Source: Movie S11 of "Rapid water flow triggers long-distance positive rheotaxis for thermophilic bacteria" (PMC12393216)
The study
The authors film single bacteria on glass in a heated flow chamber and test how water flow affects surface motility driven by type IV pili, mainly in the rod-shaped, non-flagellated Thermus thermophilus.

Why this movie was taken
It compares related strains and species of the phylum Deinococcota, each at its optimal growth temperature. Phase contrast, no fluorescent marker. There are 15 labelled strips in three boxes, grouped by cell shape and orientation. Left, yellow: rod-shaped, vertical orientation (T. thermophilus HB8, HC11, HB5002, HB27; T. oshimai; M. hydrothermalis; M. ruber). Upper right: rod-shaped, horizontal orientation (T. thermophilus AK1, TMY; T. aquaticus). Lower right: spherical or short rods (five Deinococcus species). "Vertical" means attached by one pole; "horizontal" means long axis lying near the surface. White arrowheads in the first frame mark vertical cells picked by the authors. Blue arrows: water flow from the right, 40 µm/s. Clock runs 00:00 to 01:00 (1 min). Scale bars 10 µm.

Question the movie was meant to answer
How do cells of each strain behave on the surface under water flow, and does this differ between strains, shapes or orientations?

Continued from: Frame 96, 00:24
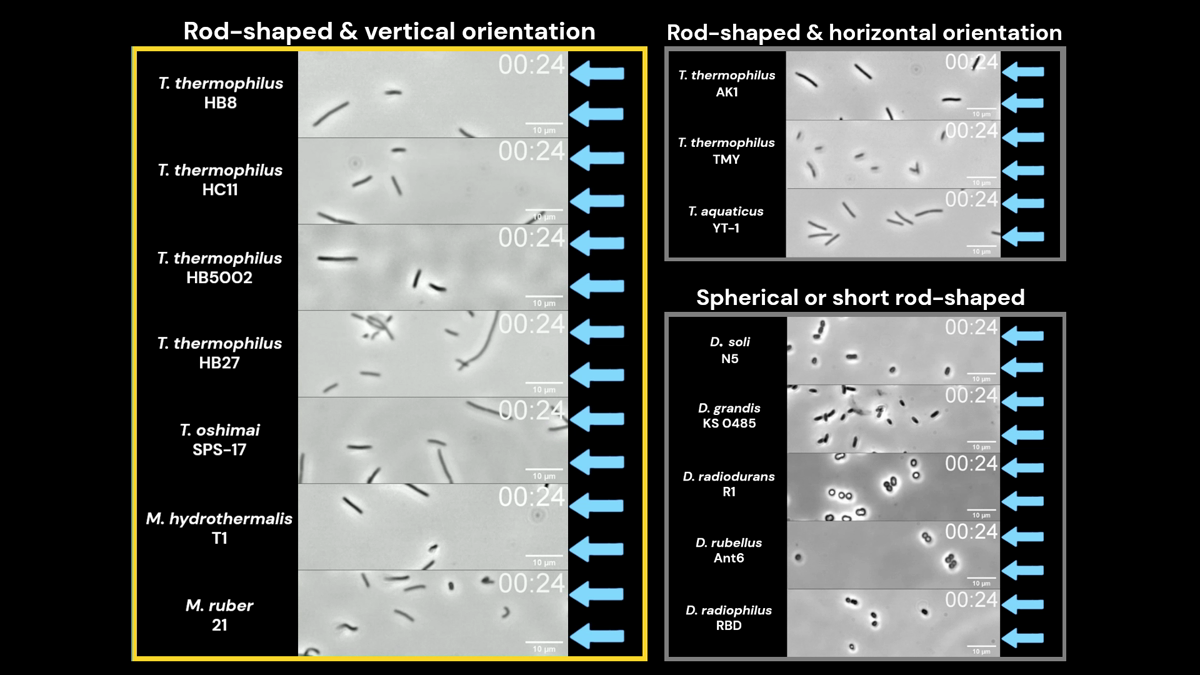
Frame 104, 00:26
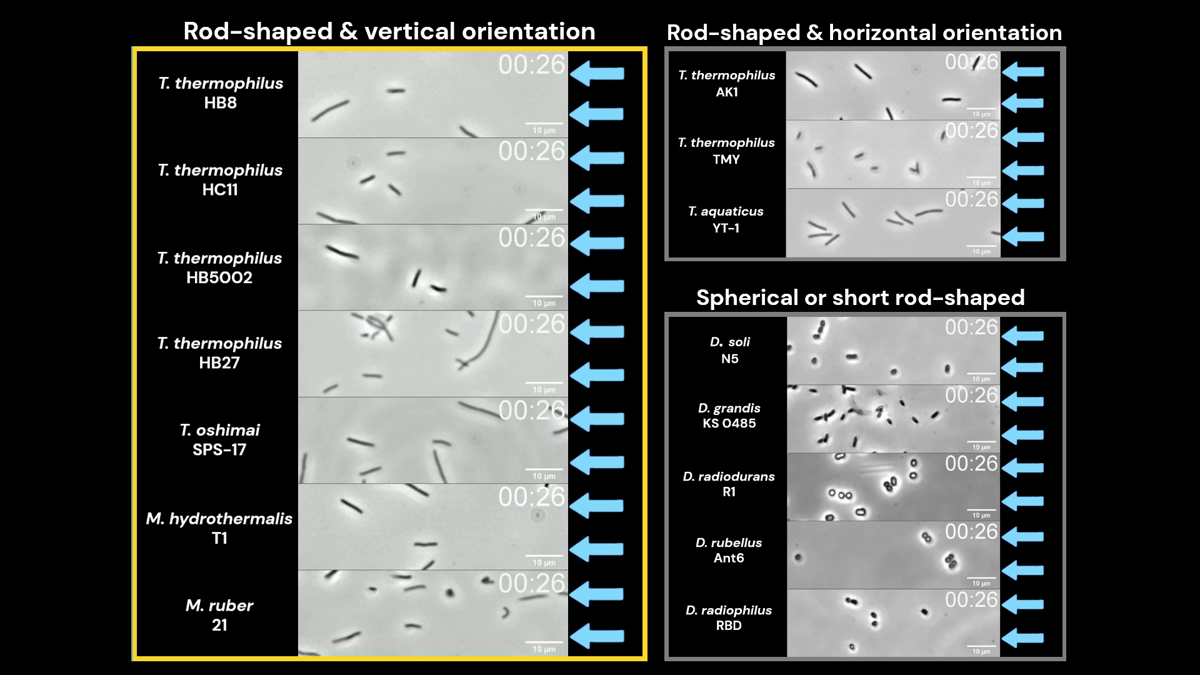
Rods in several strains turn about a held upstream pole. M. hydrothermalis completes its first full cycle: the lower rod that had turned and foreshortened falls back within about a second to full length along the flow, its upstream end nearly fixed, so its polar anchor survived. In T. oshimai the rod that had slipped broadside and then let go swings within 1–2 s from steep to nearly in line, with its upstream end now holding its place. It has apparently changed from sliding on contacts along its body to a tether at one pole, and drag then laid it downstream.

Other rods resist drag. The left HB5002 rod pivots out of line, and two HC11 rods shorten toward their upstream ends, probably because their downstream poles lift as contacts let go. Marked T. oshimai rods gain about 1–1.5 µm upstream, HB8 a little under 1 µm and a central M. ruber cell about 2 µm, consistent with continued retraction, while long T. oshimai rods slip downstream.

Horizontal rods stay still, as do most Deinococcus. One D. radiodurans cell shifts downstream toward a neighbour and then disappears from its site, probably losing its grip; faint streaks nearby may be a cell carried past by the flow.

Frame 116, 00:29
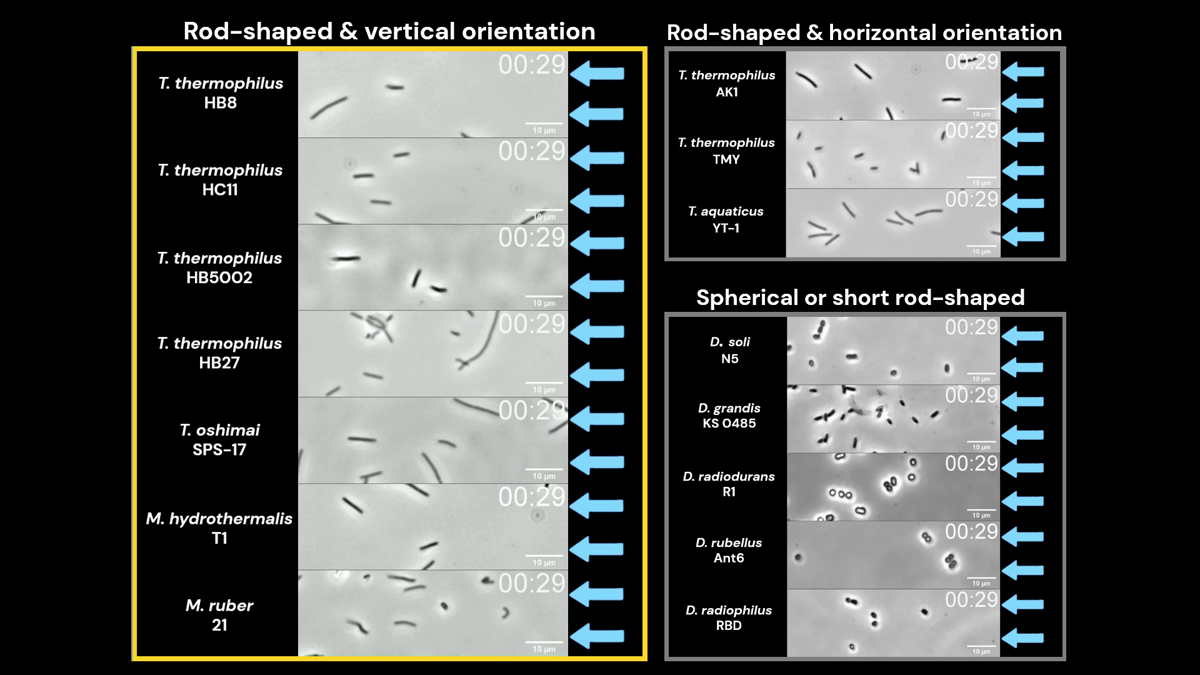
Rods that hold by a single upstream pole stay in place here while broadside neighbours are pushed along. The T. oshimai rod that swung into line keeps its upstream end fixed throughout, whereas a long rod lying across the current slips downstream, so holding seems to depend on how the body is attached rather than on strain alone.

In the horizontal group, the AK1 rod at the strip edge, which has been turning slowly, swings within about a second nearly into line with the flow. A contact probably gave way and drag turned it, though much of the rod is hidden, so the pivot point is unclear. The other horizontal rods stay still.

Among vertical strains, the left HB5002 rod swings into line early about its held upstream pole. HB8 foreshortens near its upstream end for 1–2 s, then lies out again with almost no gain. In HC11, two rods shorten and then align; the lower one ends about 2 µm downstream, perhaps re-anchored after a slip, while the upper rod gains about 1 µm upstream. The lower M. hydrothermalis rod turns out of line.

A long, faint M. ruber rod passes about 17 µm downstream in one second and is gone; it was probably carried near the surface without a grip. Most Deinococcus hold; the D. radiodurans streaks vanish, fitting a passing cell.

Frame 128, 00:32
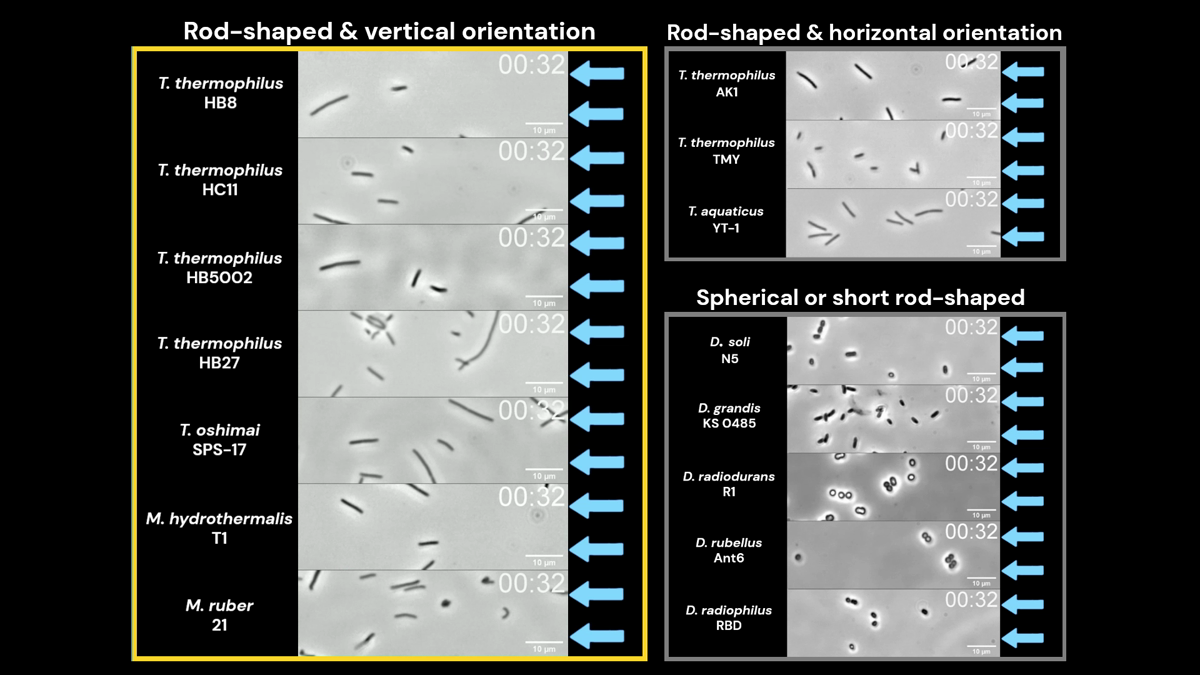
Aligning with the flow and lying flat now look like separate steps. The left HB5002 rod, already in line, first tilts slightly, then lengthens downstream by about a third while its upstream pole stays put. Its body had probably been partly lifted, and lay down as drag pushed it over a surviving polar anchor.

The left marked T. oshimai rod shortens and slants for about a second, then swings through the flow line to full length, its upstream end less than 1 µm ahead. M. hydrothermalis's lower rod also swings back into line, with no upstream gain. The lower HC11 rod advances about 2 µm and HB8 about 1 µm, consistent with pilus retraction. The upper HC11 and lower HB27 rods instead turn steeper and foreshorten, while a long T. oshimai rod slips downstream.

In M. ruber, a central rod shifts nearly 2 µm across the flow, a direction drag alone would not favour.

Alignment does not last in the AK1 rod either: it tips back out of line within about 3 s. The other horizontal rods and most Deinococcus hold; one D. soli cell slips about 1 µm downstream and a previously still one begins to turn.

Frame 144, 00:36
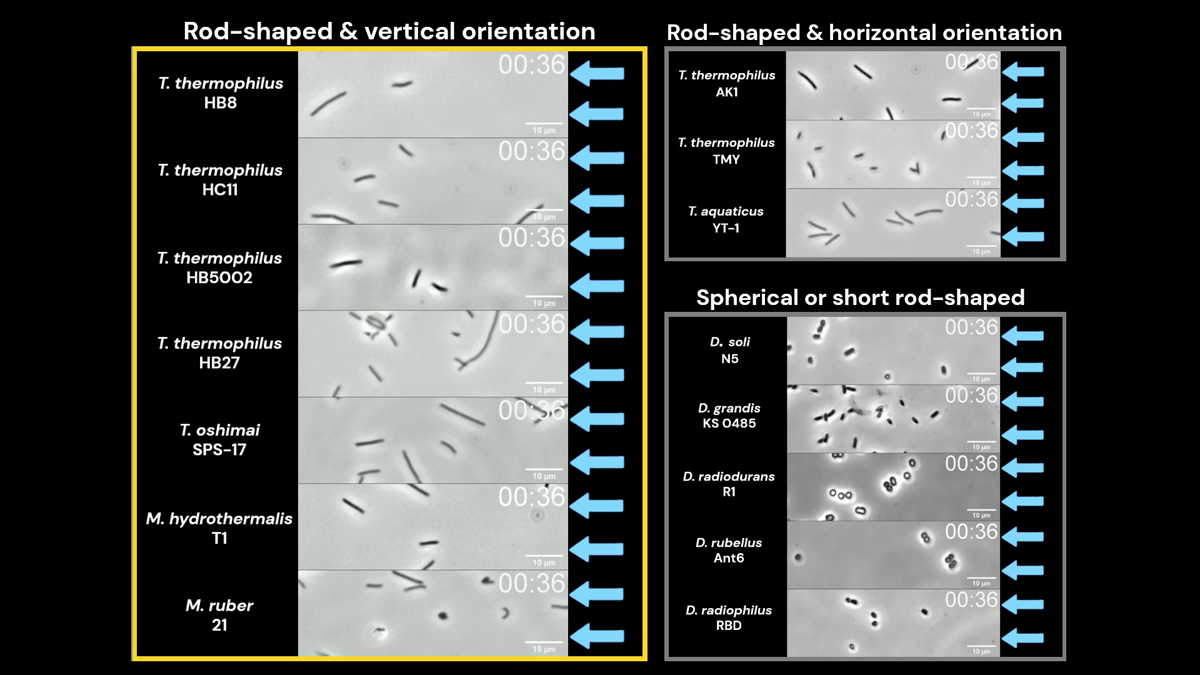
Losing one's hold and standing up look alike at first but end differently in M. ruber. The central rod, in place at 00:33, is about 10 µm downstream a second later, lying against the lower wavy rod; by 00:35 only one pale, haloed body remains there. The lower rod has probably reared out of focus, as it had done before the contact, while the central rod lost its grip, caught briefly and was carried off. The steep rod near the downstream edge also slips mostly out of view.

A dark, compact M. ruber cell moves about 3 µm across the flow. It is nearly twice as thick as a rod and stays dark, unlike the pale ringed spots of reared cells, so whether it is end-on or curled is unclear. Sideways pilus pulling is possible, but nearby rods shift the same way, so a local cross-current could contribute.

The left marked T. oshimai rod completes another cycle: it tilts, shortens for about 2 s, then lies flat again with its upstream end about 1.5 µm ahead. HB8 gains a similar distance, consistent with retraction. The left HB5002 rod foreshortens toward its upstream pole, while the upper HC11 rod swings through the flow line and back out to steep.

Long T. oshimai rods slip 2–3 µm downstream. Horizontal rods hold, as do most Deinococcus; a D. soli and a D. radiodurans cell slip 1–2 µm.

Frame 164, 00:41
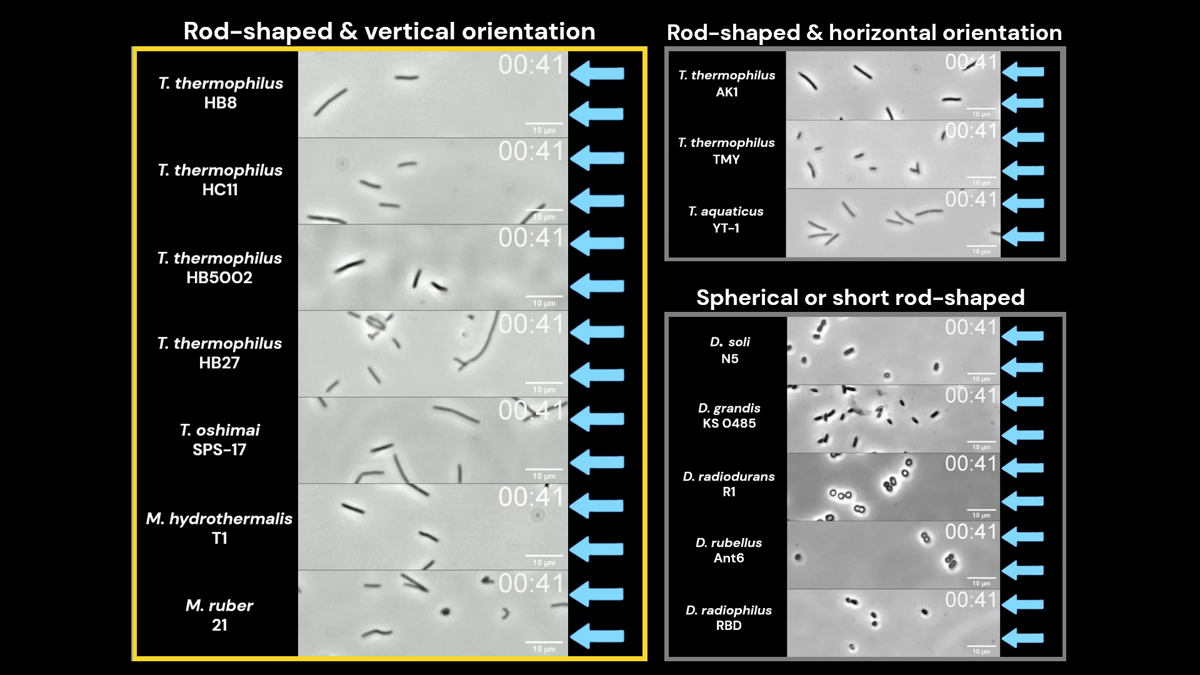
Rearing up can also reset which way a rod lies. In T. oshimai, the slanted marked rod on the upstream side stands up as a pale spot, falls downstream within about a second, then swings fully across the flow about its upstream end. That end stays close to where the spot was, so one polar attachment probably survives while other contacts change.

M. ruber's haloed patch lies out again as one long, wavy rod about 10 µm long, the same length and shape as the lower rod before it reared. That cell therefore kept its anchor, while the central rod that had touched it does not reappear and was probably lost. An upper M. ruber rod aligns with the flow for about 3 s, then slants again, beside a partner that has not shifted.

The lower M. hydrothermalis rod shortens and lies out tilted without upstream gain. The left marked T. oshimai rod, by contrast, shortens while its upstream end gains about 2.5 µm, and HB8 gains nearly 2 µm, consistent with retraction. HC11's steep rod swings into line.

Long T. oshimai rods slip about 2 µm downstream, as do two D. soli cells; horizontal rods and most other Deinococcus hold.

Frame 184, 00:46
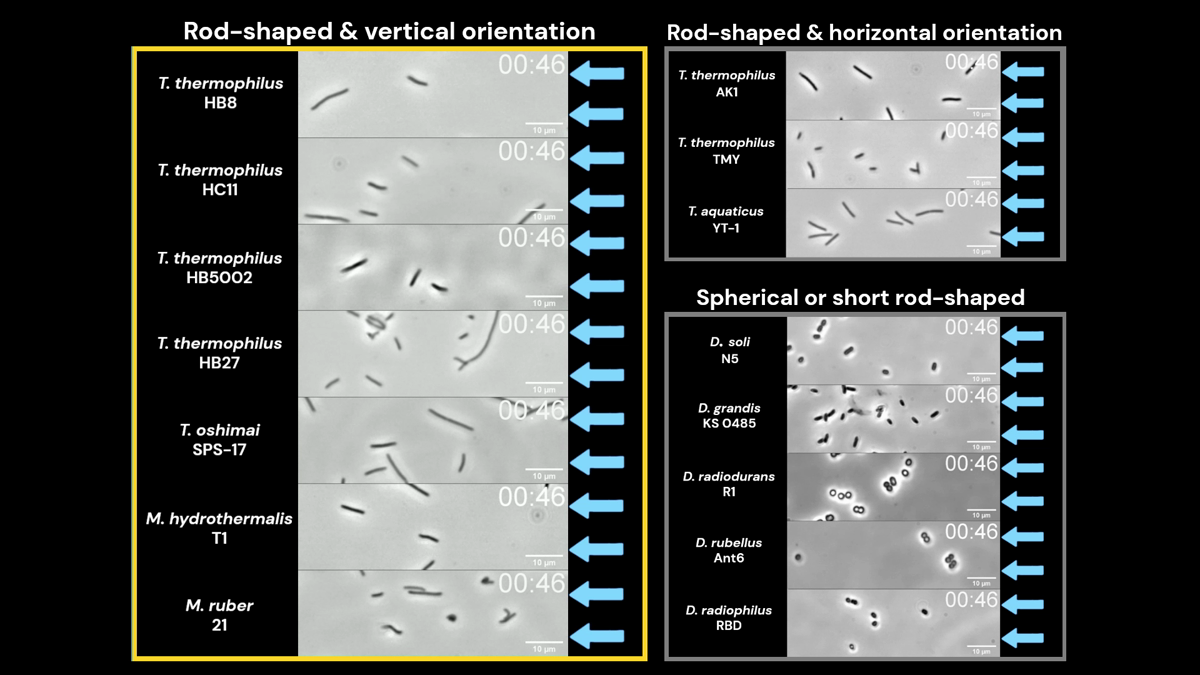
Capture by another cell joins the tether cycle. In M. ruber, a rod held near the upstream edge travels about 10 µm downstream within about 2 s, stops beside the curved cell, folds against it and ends as a Y-shaped pair. It moves slower than the bulk flow, so probably slides near the glass with fleeting contacts; stickiness or pili may hold the pair. The lower HC11 rod first advances about 1 µm, then abruptly drops about 7 µm downstream within 2 s before holding again, as if its upstream anchor failed and new contacts caught.

Where anchors hold, pulling continues. The longer of the two upper M. ruber rods aligns and gains about 3 µm steadily, drawing past a partner that does not move, which rules out a shift of the whole view. HB8 gains about 2.5 µm, consistent with retraction. M. hydrothermalis's lower rod steepens, foreshortens and swings back without gain, so its cycling remains uncoupled from progress. The left marked T. oshimai rod lengthens downstream, then shortens with about 1 µm gained.

Horizontal rods stay put, and Deinococcus essentially hold.

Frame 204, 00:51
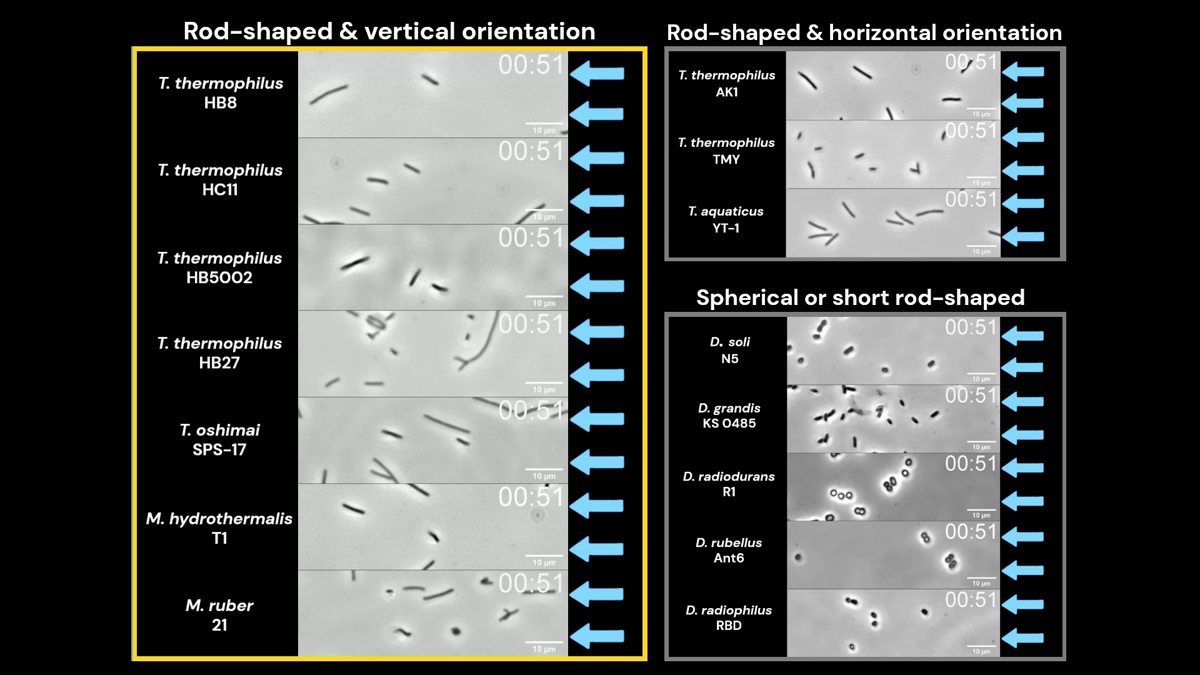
In T. oshimai, one rod repeats the rear-and-fall cycle, so standing up looks like a recurring state rather than a prelude to loss. The marked rod left lying across the current shortens over about 3 s, becomes a bright spot near its upstream end, then falls downstream within about a second. The polar hold probably survived while the other contacts let go. The left marked rod's upstream end gains about 1.5 µm as its body foreshortens, so pulling and lifting can overlap.

The T. oshimai rod that had held by its upstream end is less lucky: a long rod slipping broadside reaches that end, and within 3–4 s the held rod is turned almost parallel to it. Contact with a sliding neighbour can probably break an anchor that drag alone did not.

M. ruber's dark, compact cell moves another 3.5 µm or so across the flow while its neighbours mainly gain 2–3 µm upstream. That weakens the cross-current explanation and favours sideways pilus pulling. The longer upper rod slides past its stationary partner. HB8 gains about 3 µm steadily.

M. hydrothermalis again rears without clear upstream progress. An HC11 rod slips about 2 µm downstream, and a long T. oshimai rod about 3–4 µm. Horizontal rods and Deinococcus essentially hold.

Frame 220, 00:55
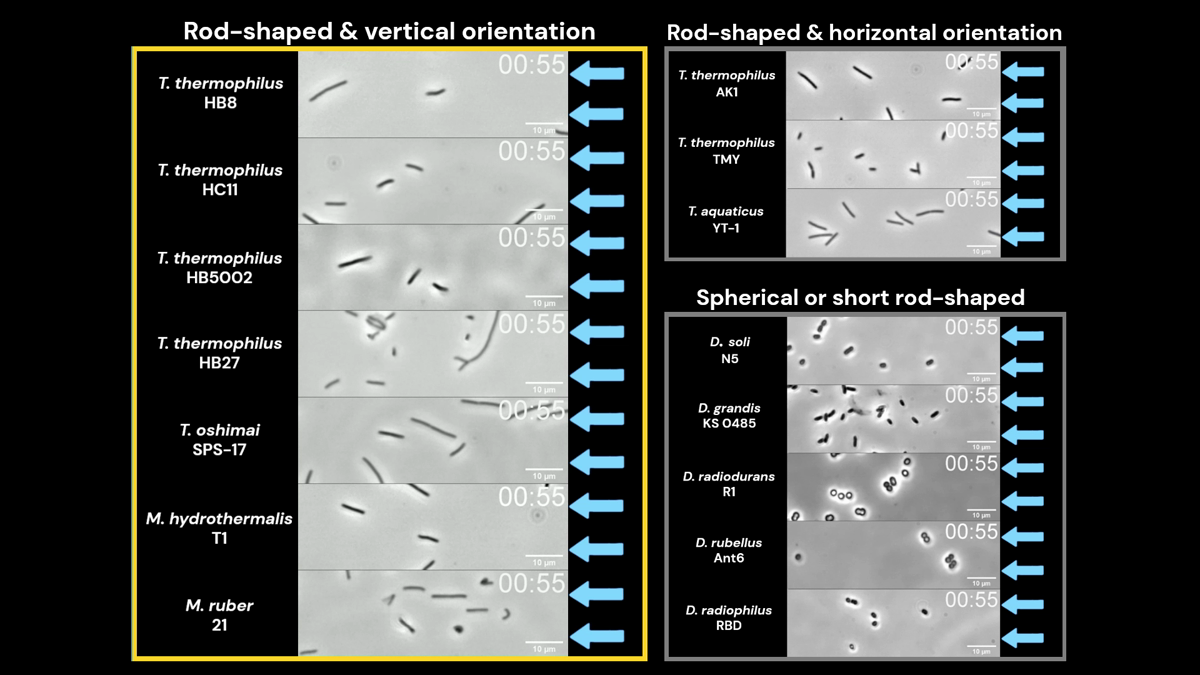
Capture between M. ruber cells proves reversible. The Y-shaped pair rearranges for about 2 s and then parts. The freed rod lies along the flow roughly 5 µm farther downstream and is still near there a second later, perhaps caught by its upstream pole, while the curved cell remains. The long, wavy M. ruber body rears to a bright spot and falls back, ending as a straight slanted rod.

In HC11, the lower rod holds and then abruptly drops about 6 µm, aligning before it stops: another anchor failure and recapture. HB8 and the middle HC11 rod still gain 1.5–2 µm upstream, consistent with retraction.

In T. oshimai the short rod caught against the long one now slides with it and leaves the strip by 00:55, so that contact has probably cost it its hold. The upstream marked T. oshimai rod swings into line and out across the flow about its upstream end, while the long neighbour slips 3–4 µm. HB27's compact cell pales end-on and returns. M. hydrothermalis's lower rod falls into line without gain.

Horizontal rods hold; so do most Deinococcus, though a D. radiodurans cell appears at the strip edge and stays.

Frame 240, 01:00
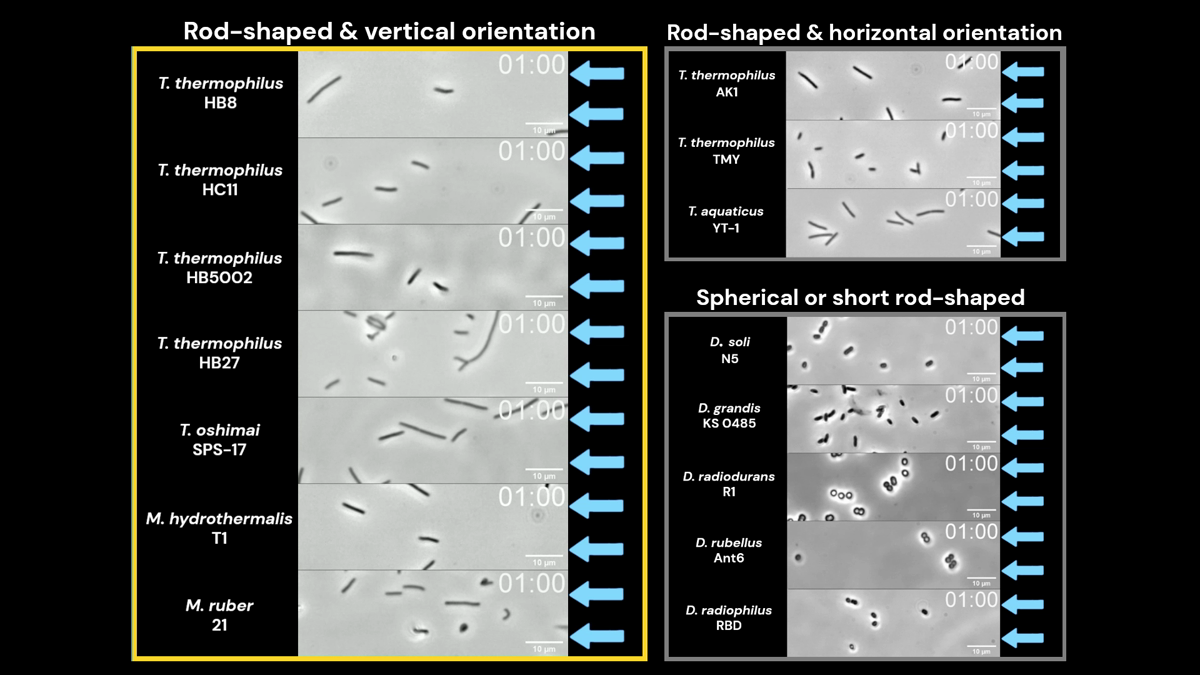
A hold regained after capture can be brief in M. ruber. The rod freed from the curved cell disappears within about a second, and a blurred body near the downstream edge may be that rod being carried off. Its neighbours keep pulling: the longest rod tilts, realigns and gains about 3.5 µm upstream, and the slanted one gains a similar distance. Another cell rears to a pale spot for about 2 s, then falls downstream, ending roughly 1.5 µm ahead.

HB8 and the upper HC11 rod gain 1.5–2 µm, consistent with continued retraction. In HB27, one compact cell tips into a rod along the flow while another pales end-on. The left HB5002 rod swings into line about its upstream pole, which has itself crept about 5 µm upstream since the start, so that cell pulls slowly as well as pivots. The left marked T. oshimai rod swings through the flow line and out, without gain. Long T. oshimai rods slip 2–4 µm; M. hydrothermalis shortens and re-extends in place.

Horizontal rods and Deinococcus essentially hold. Over the minute, upstream progress appears mainly in one-pole-attached rods, though attachment alone does not guarantee it.

